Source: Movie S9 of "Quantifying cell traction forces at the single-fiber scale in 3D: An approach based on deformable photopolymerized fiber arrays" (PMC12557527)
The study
The authors print arrays of suspended, deformable fibers by two-photon polymerization, place cells on them, and compute cell forces in 3D from how the fibers bend.

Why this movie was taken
It is an example of the force measurement on an adherent cell type. A human umbilical vein endothelial cell (HUVEC, Lifeact-GFP, which labels actin; shown cyan) is on two orthogonal layers of fibronectin-coated, far-red-labelled soft fibers (80 µm long, exposure 600 µs, stiffness 3.5 nN/µm, 10 µm lateral spacing, layers 10 µm apart). These are rendered views, not raw images. Left half: fibers coloured by deflection (0 to 7.5 µm). Right half: fibers coloured by computed force density (0 to 4.5 nN/µm). Each half has a small maximum projection at the outer edge, a larger top view and a side view below. Forces are computed only where cell and fiber meet, and forces along the fiber axis are not included. Bottom: contractility (summed force, nN) against time. Total about 17 h; no scale bar.

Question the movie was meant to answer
Where and how much, if at all, does the cell deflect and pull on the fibers, and does its total force vary over time?

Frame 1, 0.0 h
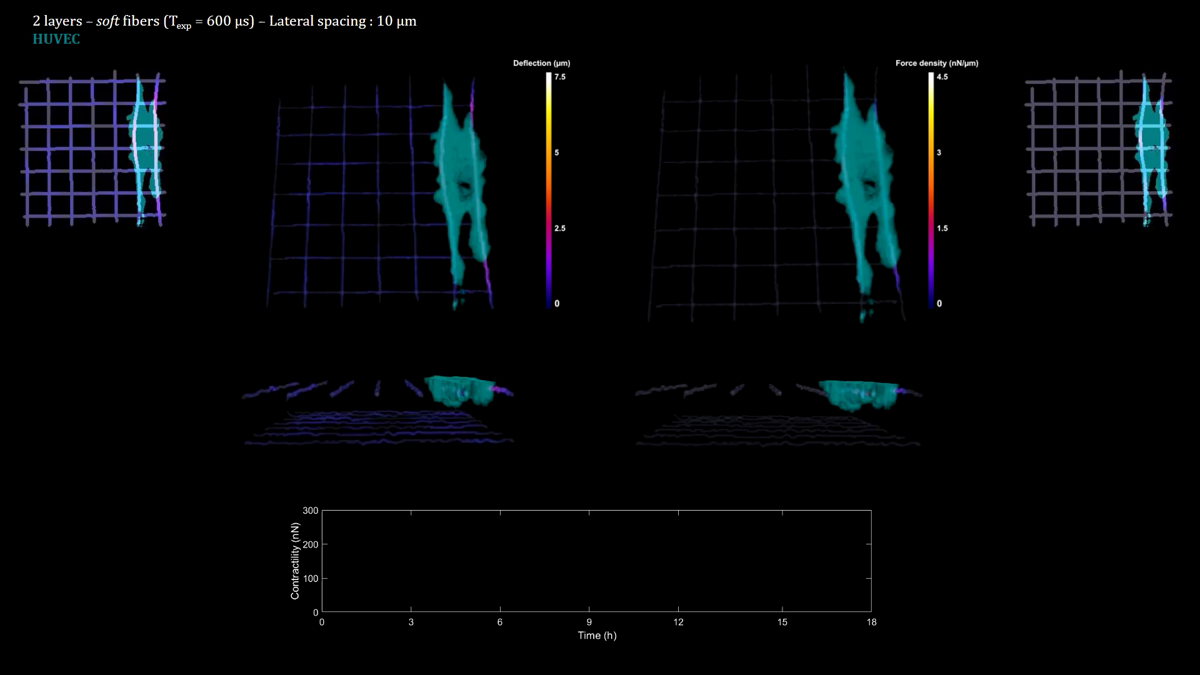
This endothelial cell is a contractile body held up by a few adhesive lines. Normally, integrins bind the fibronectin coat and link through focal adhesions to actin, which Lifeact-GFP reports here. Myosin II tensions that actin, and where adhesions hold, the fiber bends until its elastic resistance balances the pull. Endothelial cells use this machinery to spread, migrate and sense matrix stiffness; here the soft fibers turn it into a readout. The experiment asks where this cell pulls, how hard, and whether the total changes over 17 h. Pulling along a fiber's axis goes uncounted, so force in an aligned cell may be underestimated.

The cell has already spread, bridging the two outermost parallel fibers of the upper layer and extending arms along them, with a forked end where each arm follows its own fiber. This suggests contact guidance by adhesive lines. Its body sags between the fibers but does not clearly reach the lower layer, which is almost undeflected. The outermost fiber is bent inward by roughly 2 µm, with a low force density, well under 1.5 nN/µm. The inner fiber, however, bows the same way, about 2–2.5 µm away from its partner beside the widest part of the body. The pair is therefore not simply pinched together: perhaps lobes beyond the inner fiber pull on it, or the thick body pushes it aside. The contractility trace is still empty.

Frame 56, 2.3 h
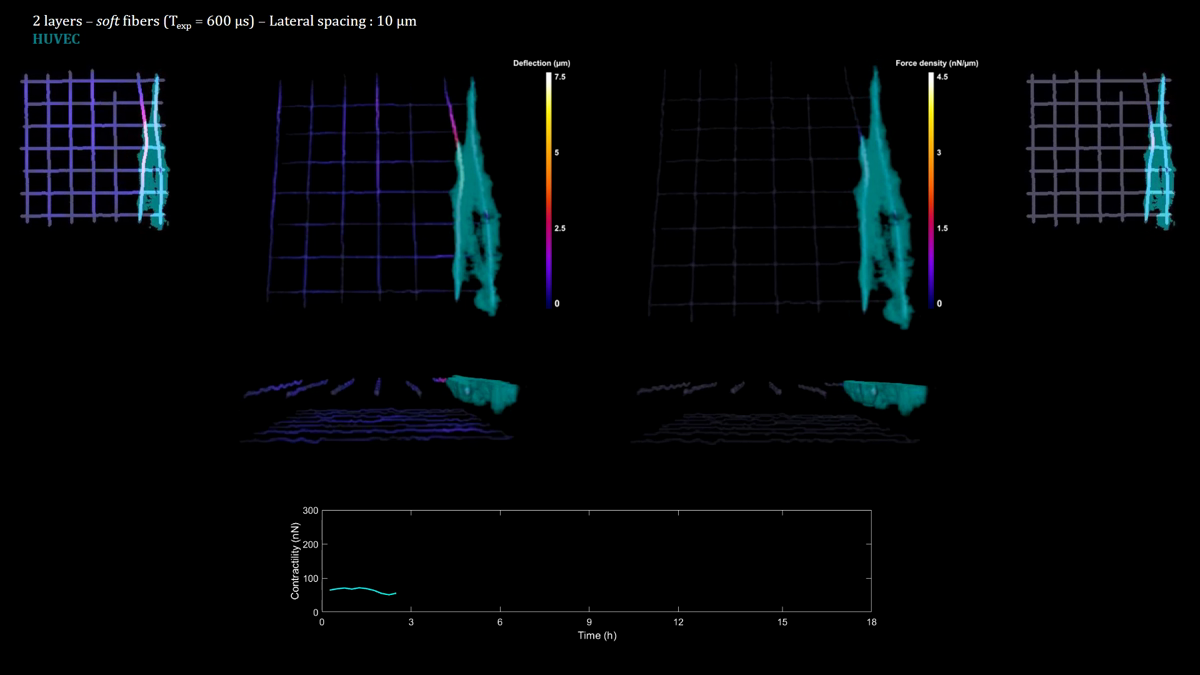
The endothelial cell stays on the same two upper-layer fibers, turns from bowing both the same way to pulling them together, and redistributes its grip along them. It lengthens its arms until it spans nearly the whole fiber length, with a brief retreat at one end. The inner fiber swings from 2–3 µm outward to inward within the first half hour, wavers near 1 h, and by 1.5 h is pinched about 3 µm toward its partner, which supports tension across the gap. Then a perforated actin sheet spreads between the fibers at one end. By 2.3 h the opposite arm has withdrawn from the inner fiber, while its partner still holds the outermost one. The uncovered inner segment slants toward the cell, deflected by roughly 2–3 µm. It shows almost no force density because it is only transmitting a pull applied where the cell still holds.

Total contractility is about 65–70 nN, then falls to about 50 nN from roughly 1.5 h, with a slight upturn at the end. The fall begins before the arm withdraws, so that detachment cannot be the whole cause. Adhesion turnover or weaker myosin tension during re-spreading is plausible, as is a turn of the pull toward the uncounted fiber axis.

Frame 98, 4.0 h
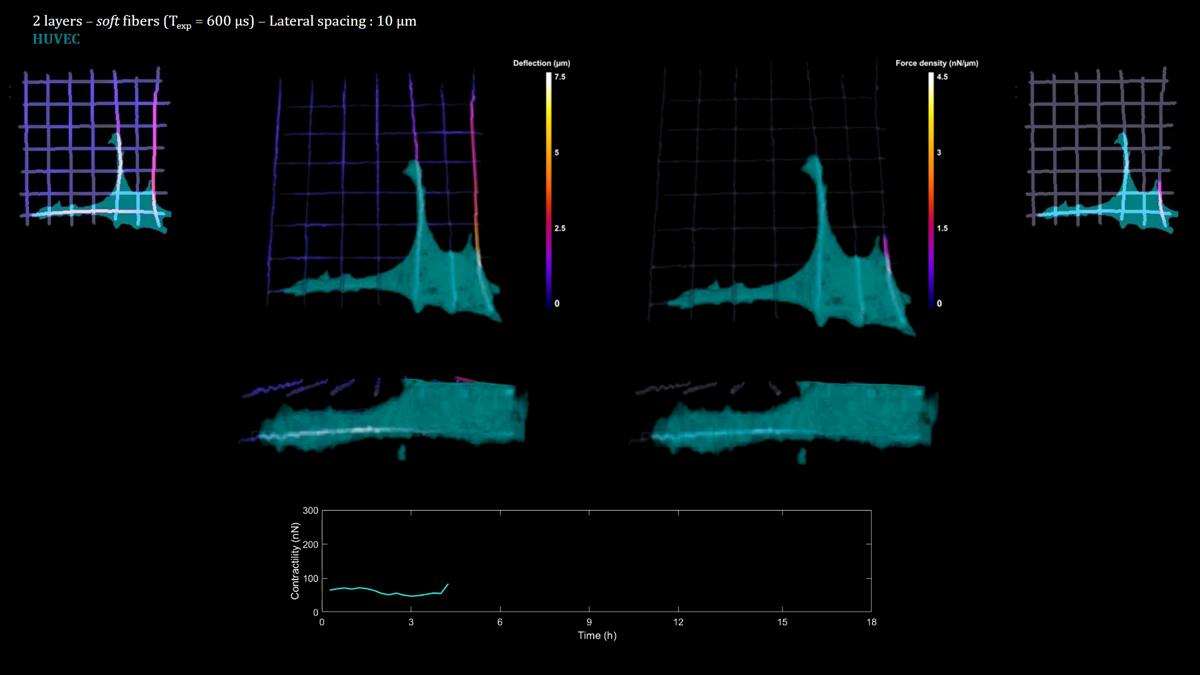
The endothelial cell switches from gripping two parallel fibers to anchoring in three dimensions, across both layers, in two visible steps. Until 3.5 h it only trades grip along the outer pair: the withdrawn arm is back by 2.6 h, so that loss was brief, and one end of the outermost fiber is bared at 3.1–3.4 h, then re-covered.

By 3.7 h the cell has vacated the far half of the pair and bunched at the near end, where its deepened body reaches the lower layer and a small tip touches the edge fiber there, which already bends by about 2 µm. The bared upper fibers slant inward by about 2–3 µm. Contractility stays near 55 nN, so withdrawal and first contact cost and gain little countable load. Probably the far adhesions gave way and the gathered body met new fibronectin below.

By 4.0 h the cell has taken hold of the third fiber inward and sent an arm some 45 µm along the lower edge fiber, and contractility jumps to roughly 80 nN. The outermost fiber bends by about 3–4 µm near the cell, with force density approaching 2 nN/µm. Tension may have risen, but pulling crosswise to the upper fibers also makes more of it countable.

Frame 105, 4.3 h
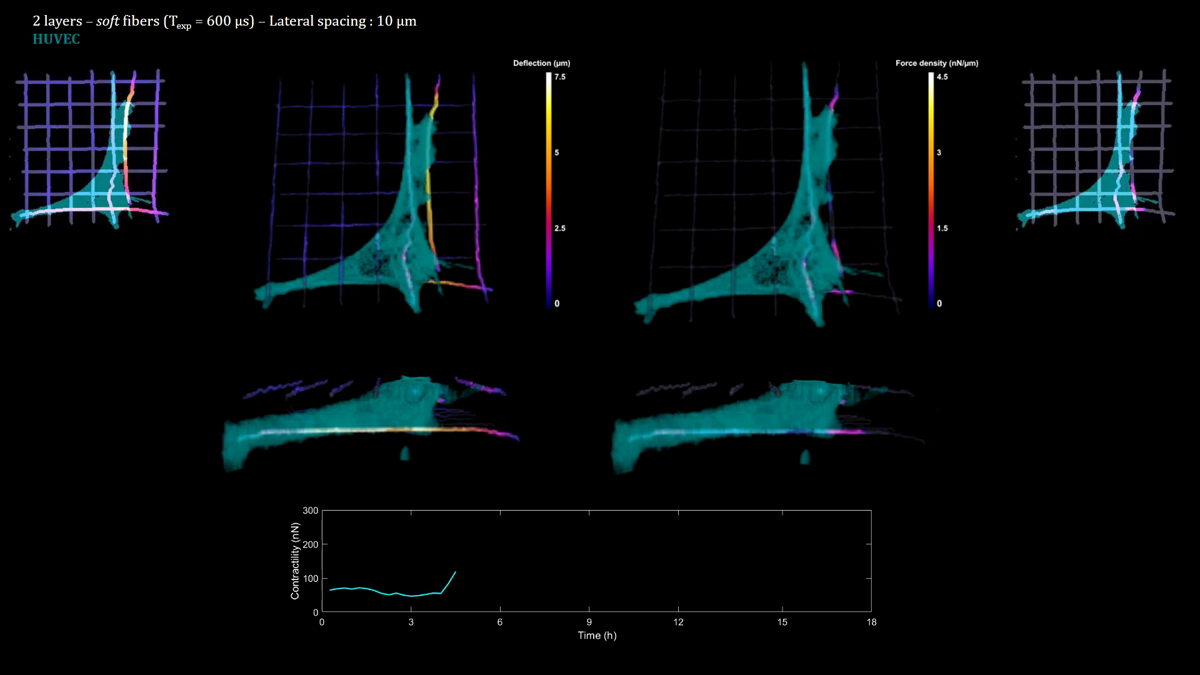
The endothelial cell lets go of the outermost fiber and transfers its load inward, yet pulls harder overall. The freed fiber springs back to about 2 µm of deflection with almost no force density. Thin actin strands still point toward it, as expected of retraction fibers left where an edge withdrew. Probably the rear adhesions failed under rising tension.

Meanwhile the cell runs an arm to the far end of the third fiber inward, some 30 µm further within one interval, and stretches a perforated sheet between this arm and the one on the lower layer. The inward-curved edge between them suggests tension borne by two anchored arms. Fitting this, the second fiber is drawn inward by roughly 5–6 µm, and the lower edge fiber is bent by about 4–5 µm, with force density near 1.5 nN/µm where each emerges from the cell.

Contractility climbs from about 80 to 120 nN despite the lost attachment. Stronger myosin tension is plausible, but this right-angled grip also makes more of the pull countable.

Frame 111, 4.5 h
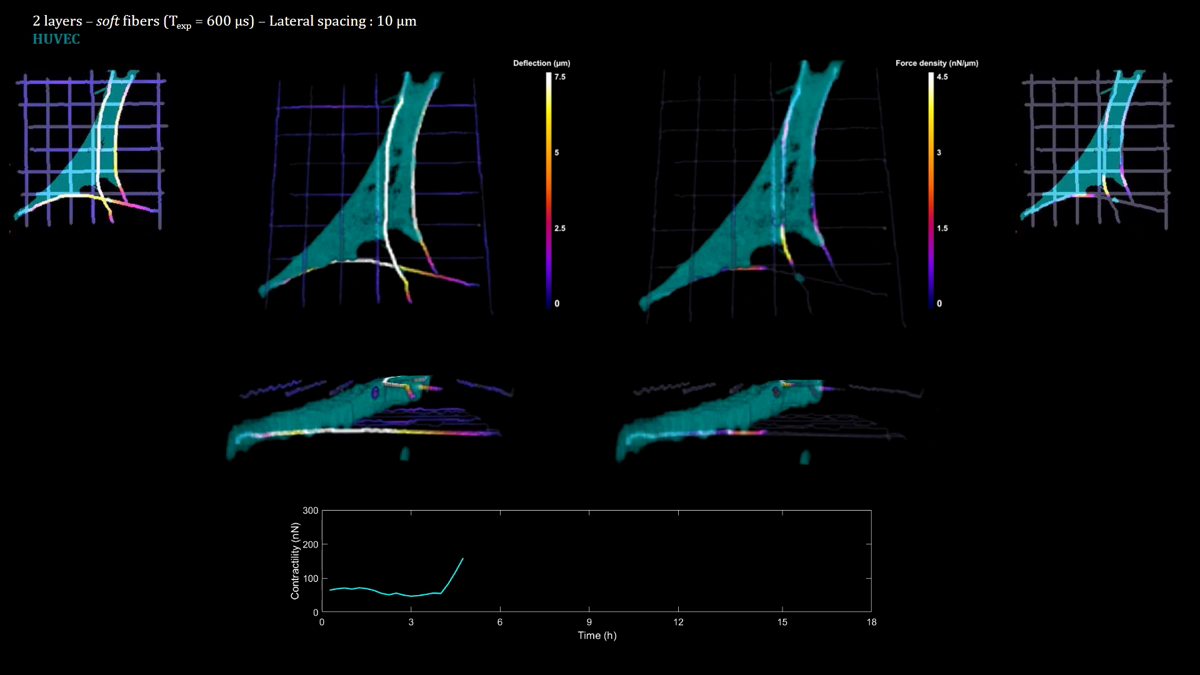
The endothelial cell contracts strongly between its two layers, drawing their fibers toward each other. It bows the second and third upper fibers toward its lower arm, each by about 7 µm or more, and bends the lower edge fiber just as far back toward its body. These opposing bends fit one actomyosin sheet under tension between anchors at right angles.

Contractility rises from about 120 to 160 nN, although the cell has vacated the near corner. Because the same fibers bend further with less adhesion there, stronger myosin tension now looks likelier than better countability alone. The rear has drawn up into an inward-curved edge, and where the third fiber emerges from it force density reaches about 3.5–4 nN/µm, probably because a few last adhesions there resist retraction.

The outermost fiber has nearly straightened, so its release is complete. Meanwhile the cell covers the second fiber to its far end and overlaps the fourth, which it barely loads.

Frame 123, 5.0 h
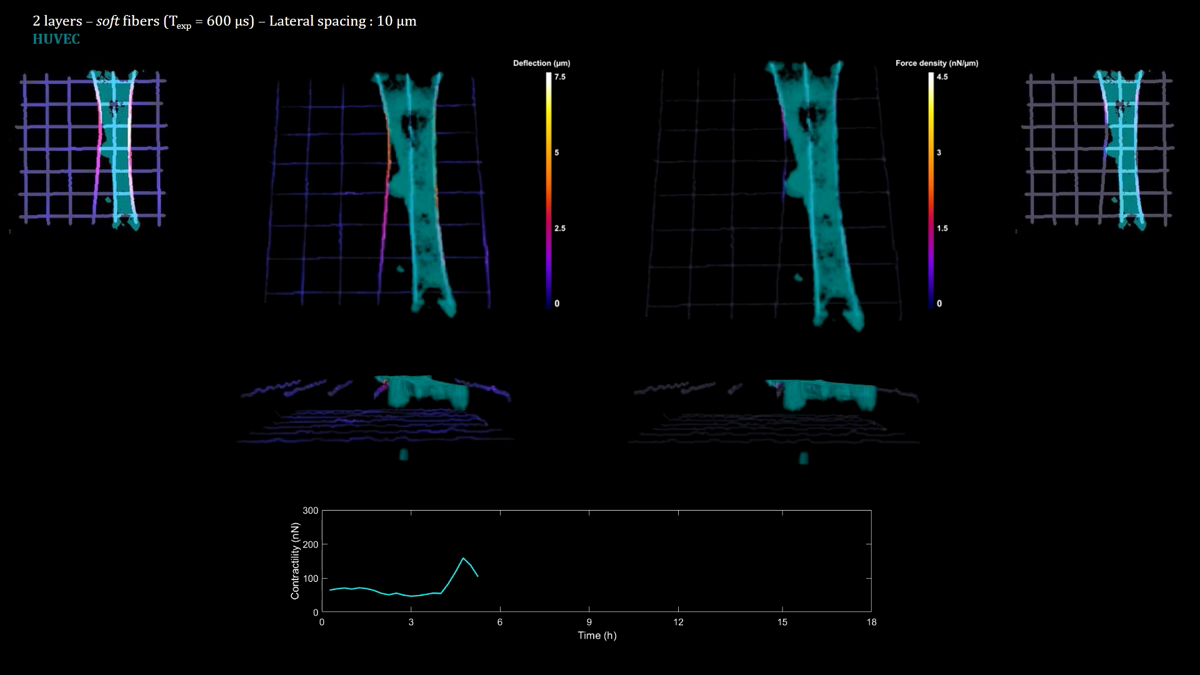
The endothelial cell gives up its 3D anchorage and becomes a bridge between parallel fibers again. By 4.8 h it has regrown along the second and third upper fibers to their near ends, so that it spans them fully, and has widened onto the fourth. Its lower arm has meanwhile put its tip on the next lower fiber, shrinking its hold on the edge fiber, where force density reaches about 4 nN/µm.

By 5.0 h that arm is gone, leaving only a blunt bulge on the cell's flank, and the lower fibers have sprung straight. Probably these few overloaded adhesions gave way and tension pulled the arm in. The cell now draws the second and fourth fibers toward each other, by about 3–4 µm each, leaving the third between them nearly straight, as opposing pulls would.

Contractility falls from 160 to 140 nN while the arm still holds, then to about 105 nN. That is still twice the earlier parallel-grip level, favouring a real rise in tension.

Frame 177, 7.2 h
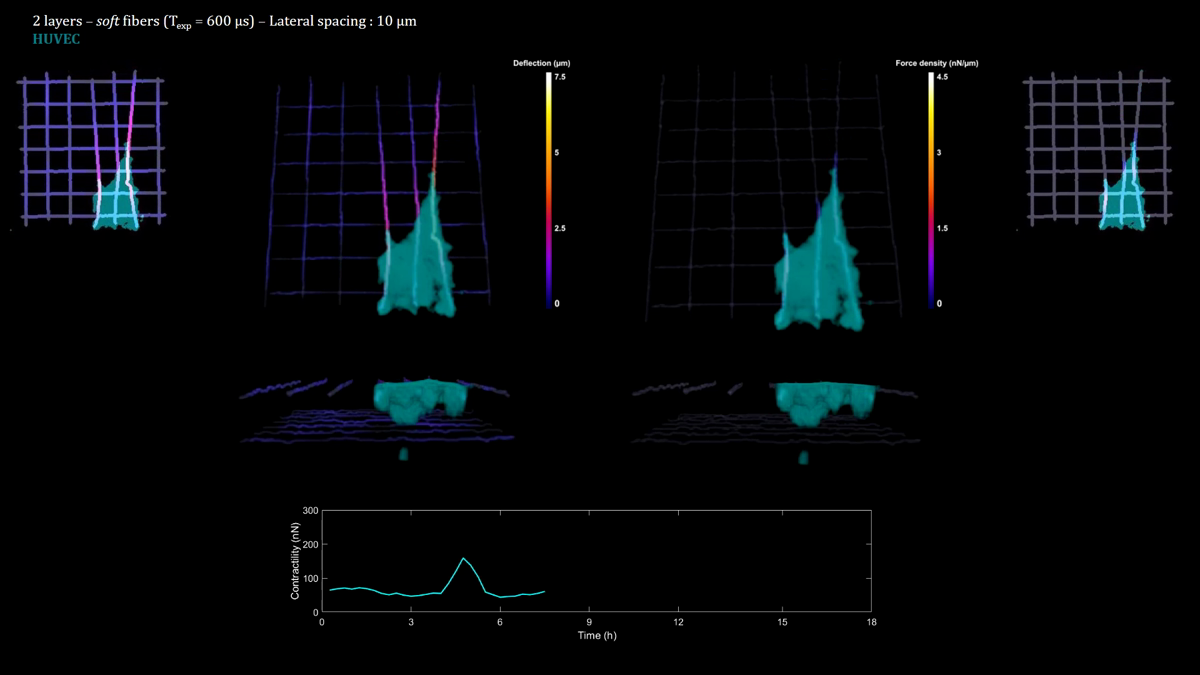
The endothelial cell ends its contractile burst and then relocates along its fibers, from a full-length bridge to one end. Contractility falls from about 105 to 60 nN by 5.3 h and about 45 nN by 5.8 h, as the cell lets go of the fourth fiber and narrows to the second and third, which straighten. The decline thus continues well after the lower arm is lost.

From 6.3 h the cell bares the near end of the third fiber and then part of the second, and by 6.5–6.7 h its edges carry rounded bulges, probably blebs or retracting lobes. Its mass is then toward the far end. By 7.0 h it has re-covered the near ends and instead let go of the third fiber's far end, holding the far side only by a tapering process on the second. By 7.2 h that too has drawn back and the cell is gathered at the near end. Probably the far adhesions failed one after the other and tension pulled the body across.

There it spans the second to fourth fibers, drawing the outer two together by about 2.5–4 µm outside the cell. Contractility is only about 60 nN, so the wider span alone does not restore the burst. Its thicker body sags toward the lower layer, which remains undeflected.

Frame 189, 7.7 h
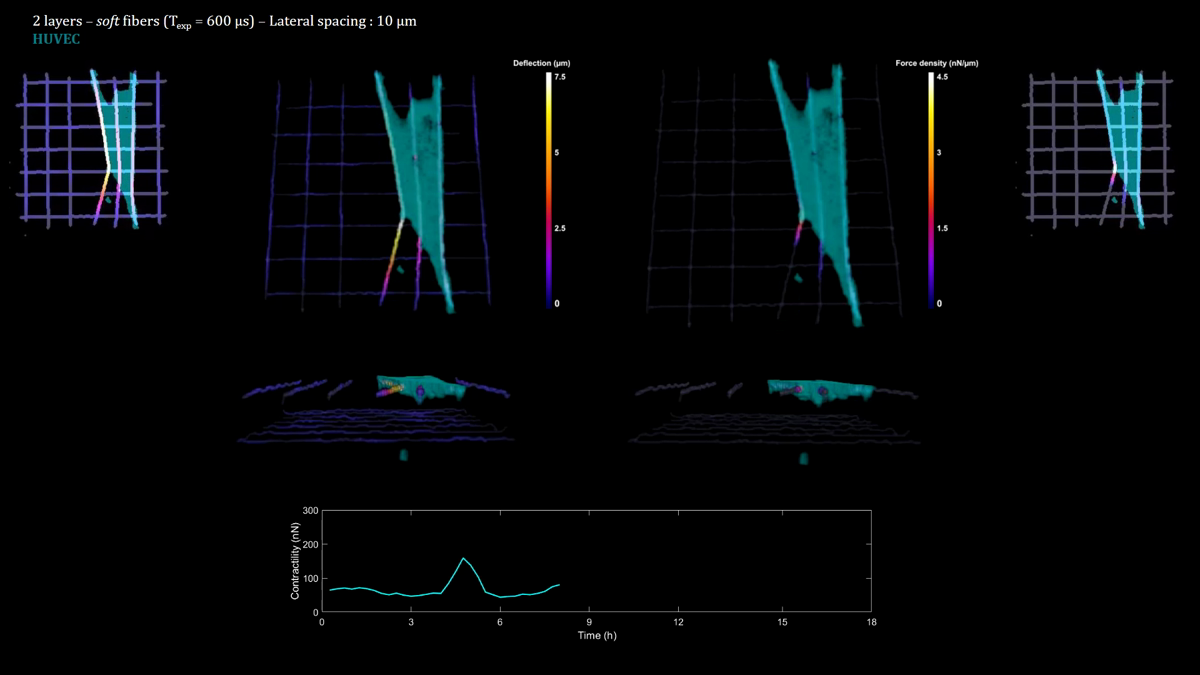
The endothelial cell polarizes back toward the far end, leading with two fiber-guided arms and leaving a single tail. After little change until 7.4 h, by 7.5 h it has pushed arms along the second and fourth fibers, the latter by some 35 µm, while its sagging body flattens. It has probably respread its bunched mass along the fibronectin lines rather than added much new material. By 7.7 h both arms reach the far end, with the sheet between them ending in an inward-curved edge, as tension between two anchors would give.

The rear meanwhile releases the near ends of the third and fourth fibers but stays attached along the second. The fourth is bent by about 7 µm at the withdrawing corner, where force density rises to roughly 4 nN/µm, so a few adhesions there probably resist retraction. Contractility climbs from about 60 to 80 nN with the lower layer undeflected, so a partial force rise does not require 3D anchorage.

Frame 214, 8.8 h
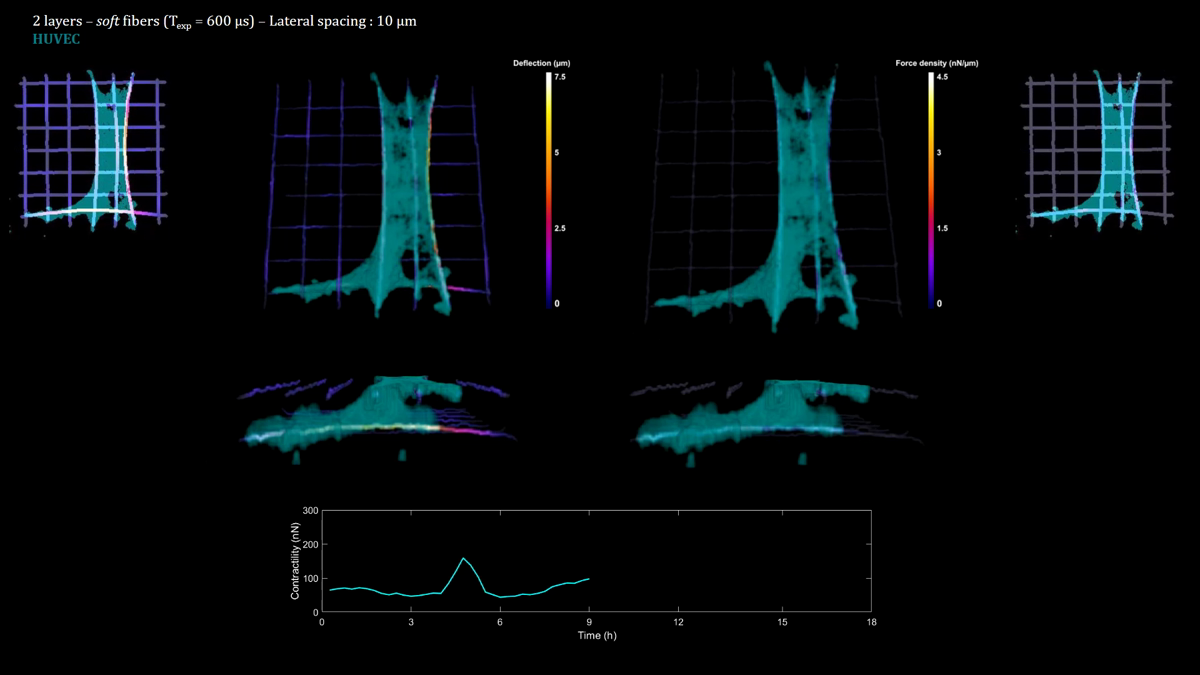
The endothelial cell reverses again and regains 3D anchorage, this time through a narrow column rather than its whole body. By 8.1 h its tail on the second fiber has withdrawn, leaving a compact body that pinches the second and fourth fibers together, bending them by up to about 5–7 µm. By 8.2 h a knobbly arm runs along the fourth fiber, perhaps driven partly by blebbing. By 8.6 h this arm reaches the near end and drops a narrow column onto the lower edge fiber, which already bends by about 2.5 µm. So the protrusion both adheres and pulls soon after contact.

By 8.8 h the cell has spread sideways along that fiber and drawn it toward its body by some 6–7 µm. The sheet joining its arms encloses a gap near the second and third fibers.

Contractility rises gradually from 80 to just under 100 nN, with low visible force density. Right-angled anchorage thus need not trigger an immediate jump; the broad contact probably spreads the load.

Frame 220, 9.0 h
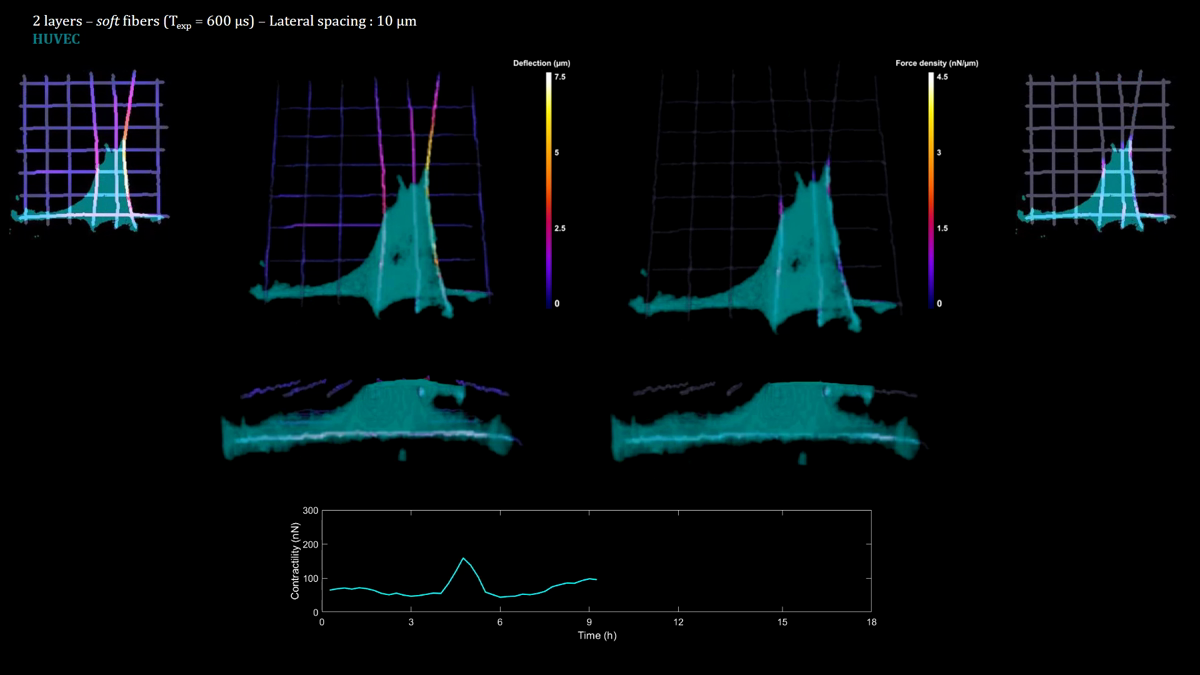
The endothelial cell shifts its weight onto the lower layer, releasing the far halves of its upper fibers while spreading along the full length of the lower edge fiber. Its far edge retreats by almost 30 µm in one interval, leaving short spikes, as the lower foothold grows about 12 µm past the second fiber, beyond the outermost one, and a little further the other way. Probably the far adhesions failed under tension and the recovered cell body and membrane supplied the spreading; which came first is unseen. The gap in the sheet has shrunk to a small perforation.

The cell still pinches its upper fibers: the bared segments of the fourth and second slant inward by about 2.5–3 and 5–6 µm, with force density of roughly 1–1.5 nN/µm where they emerge. The lower fiber looks less sharply bowed, as expected if the grip is spread along it.

Contractility stays just under 100 nN, so the large detachment cost little total force. Right-angled anchorage again brings no burst, suggesting that the 160 nN peak needed more than this geometry.

